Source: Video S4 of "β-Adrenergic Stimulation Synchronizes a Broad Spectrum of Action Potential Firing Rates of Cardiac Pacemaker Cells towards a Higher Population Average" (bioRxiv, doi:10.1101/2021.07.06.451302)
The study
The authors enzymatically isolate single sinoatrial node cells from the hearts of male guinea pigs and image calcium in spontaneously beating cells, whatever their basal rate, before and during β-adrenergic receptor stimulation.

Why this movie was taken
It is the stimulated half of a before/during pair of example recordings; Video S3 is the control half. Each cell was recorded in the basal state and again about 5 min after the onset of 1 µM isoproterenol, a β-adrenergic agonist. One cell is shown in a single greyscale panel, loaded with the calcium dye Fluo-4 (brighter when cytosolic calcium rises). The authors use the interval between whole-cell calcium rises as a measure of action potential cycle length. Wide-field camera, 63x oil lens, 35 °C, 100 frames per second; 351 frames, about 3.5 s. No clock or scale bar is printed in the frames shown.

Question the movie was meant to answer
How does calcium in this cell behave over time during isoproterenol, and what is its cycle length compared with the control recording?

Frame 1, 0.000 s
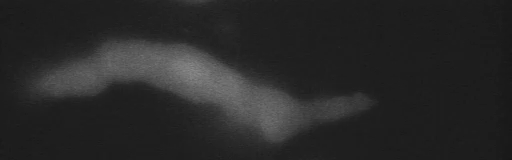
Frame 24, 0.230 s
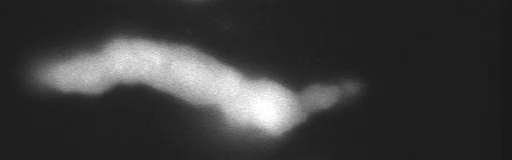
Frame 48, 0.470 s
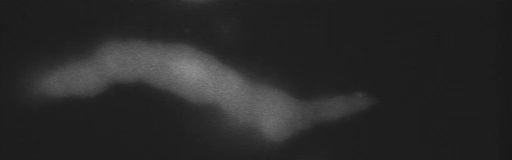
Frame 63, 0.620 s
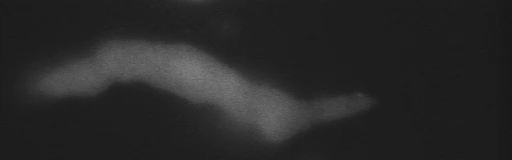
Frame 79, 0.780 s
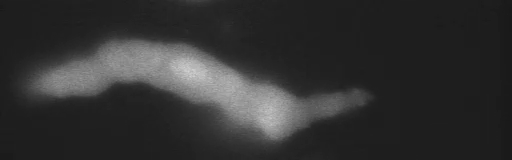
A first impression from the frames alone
Cell does not speed up in isoproterenol; cycle is the same as or slightly longer than control. Seen: upstrokes begin near 0.13, 0.65, 1.12, 1.60, 2.09, 2.55 and 3.07 s, so six cycles average about 0.49 s (0.46-0.52 s) with no trend. The control figure carried in the notes for the same cell is about 0.47 s (0.44-0.49 s). Known: guinea pig sinoatrial cells as a group shorten their cycle in isoproterenol. Inference: this cell is a non-responder or weakly paradoxical responder. Its fast basal rate suggests it may already be near its ceiling, perhaps through high basal cAMP/PKA activity. If basal rate sets the response, slow cells would speed up a lot while fast cells stay put or slow, so the drug would narrow the spread of rates in the node rather than shift every cell equally. The 0.02 s difference is only about two frames, so 'no shortening' is the secure claim, not 'slowing'. Run-down or a faded transient response by 5 min are alternatives.

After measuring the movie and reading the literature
Cell keeps its pace despite isoproterenol
One pacemaker cell beats at the same rate before and during an adrenaline-like drug, as its source paper already says; its calcium falls more steeply during the drug, which hints, without proof, that the drug reached the cell and only the rate failed to change.

Pacemaker cells are expected to beat faster under isoproterenol. This one does not. Its seven calcium transients come 491 ms apart on average (462-520 ms), against 473 ms (441-490) in the control movie of the same cell. The difference of +18 ms has a confidence interval of -9 to +44 ms: shortening beyond about 10 ms is excluded within this record, and slowing is not shown. The same script finds a 26% speeding in the S1/S2 cell, and S5/S6 shows a large slowing. So unchanged rate is 1 of 3 cells opened. Threshold, background and duplicated frames do not explain it.

The observation is right, but it is the reason the movie was published. The paper plots this cell in Figure 1C,D as 'CL unchanged', counts 12 of 166 such cells, and makes the first reader's extrapolation its headline: slow cells speed up, fast ones stay or slow, rates converge. Its regression predicts +17 ms for this cell.

The mechanism is untested: the movies have no washout, vehicle control, voltage or phosphorylation record. One measurement bears on it. In isoproterenol the calcium fall is steeper (decay constant 79 to 51 ms, 7 beats each), in unsaturated pixels, in 5 of 5 segments, after deliberate clipping of the control and after opposite gamma changes. That hints that the drug reached the cell. Other measurements go against a simple speeding of clearance: peak to half-decay is unchanged, upstroke to half-recovery is longer (110 to 128 ms), and upstroke to 80% recovery barely shortens (180 to 174 ms), whereas in the responder it falls from 217 to 147 ms. The slowing cell shows no faster decay. The cell also changed position and shape, and motion was not corrected. I therefore keep 'drug acts without changing rate' at about 0.55, for this one cell. Dormant cells with raised currents but no firing are the nearest precedent opened.

The tight relation of change to basal rate is weaker evidence than R2=0.96 suggests. With Table S1's spreads, fully independent basal and drug cycle lengths would give 0.962, because baseline sits on both axes. The narrowing of spread is separate and stands; 'slowing' of fast cells needs time-matched vehicle controls, none of which I found described.

Verdict: confirmed, already in the source paper, low interest. What the paper does not discuss is the changed calcium shape at unchanged rate, a one-cell lead.

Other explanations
1. Failed perfusion or dead receptors: for, rate unchanged, half-decay time and total transient length nearly unchanged; against, final fall steeper by about 35%. 0.15.
2. Drug acts but run-down or photodamage cancels the speeding by 5 min: cannot be excluded, no vehicle control described. 0.2.
3. PKA ceiling: for, brisk basal rate; against, steeper fall, and 473 ms is not fast here (basal cycles reach about 300 ms). 0.15.
4. Shape change from focus, position or movement: the cell moved and bent between records and motion was not corrected. Clipping, segment and gamma tests do not remove it, and the printed traces show it. 0.25.
5. Weak true slowing: inside the CI, not shown.
6. 'Basal rate sets the response' is partly arithmetic: from Table S1's SDs (856, 169 ms) independent basal and drug cycles would give R2=0.962 against the reported 0.961; implied basal-drug r about 0.19. Independent draws give 22-35% slowing cells against the reported 22.9%. The loss of spread is a separate result and stands.
These are overlapping, not exclusive.

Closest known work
Nearest: PMC8391682 (opened by keyword), the published version of the source; the unchanged rate is identical, nothing is left as new there. 
PMC8063038 (opened by keyword): dormant guinea pig cells that failed to fire in isoproterenol still raised their ionic currents. Same: receptor engaged without a rate response. Differs: dormant cells and currents, not calcium decay in a cell that keeps beating. 
PMC8456031 (opened by keyword): rabbit cells, 90% calcium decay time correlates with firing interval across autonomic states (r=0.70, 115 cells). Differs: here the fall steepens at a fixed interval, which so moderate a correlation allows. 
PMC3854983, PMC6330413 (abstracts only): change correlates with baseline by construction. 
Left as new: only the steeper calcium fall at unchanged rate, in one cell.

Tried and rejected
Slowing: rejected, CI spans zero. My earlier statement that the slowing cell 'agrees loosely' with faster clearance: withdrawn, its decay is unchanged. 'As in the responder': narrowed, because the responder's whole transient shortens and this one's barely does. Automatic mask on S6 failed on bright debris, replaced by a response-based mask. Contraction length from edges depended on brightness, not used. Exponential fits unstable in S1/S2 and a few segments, so the 70-20% time is used. Clipping as the cause of the steeper fall: tested by clipping S3, rejected; clipping does lengthen upstroke-to-50% (to 119-148 ms), so the broader top may be partly clipping, although it persists in unsaturated pixels (109 vs 130 ms).

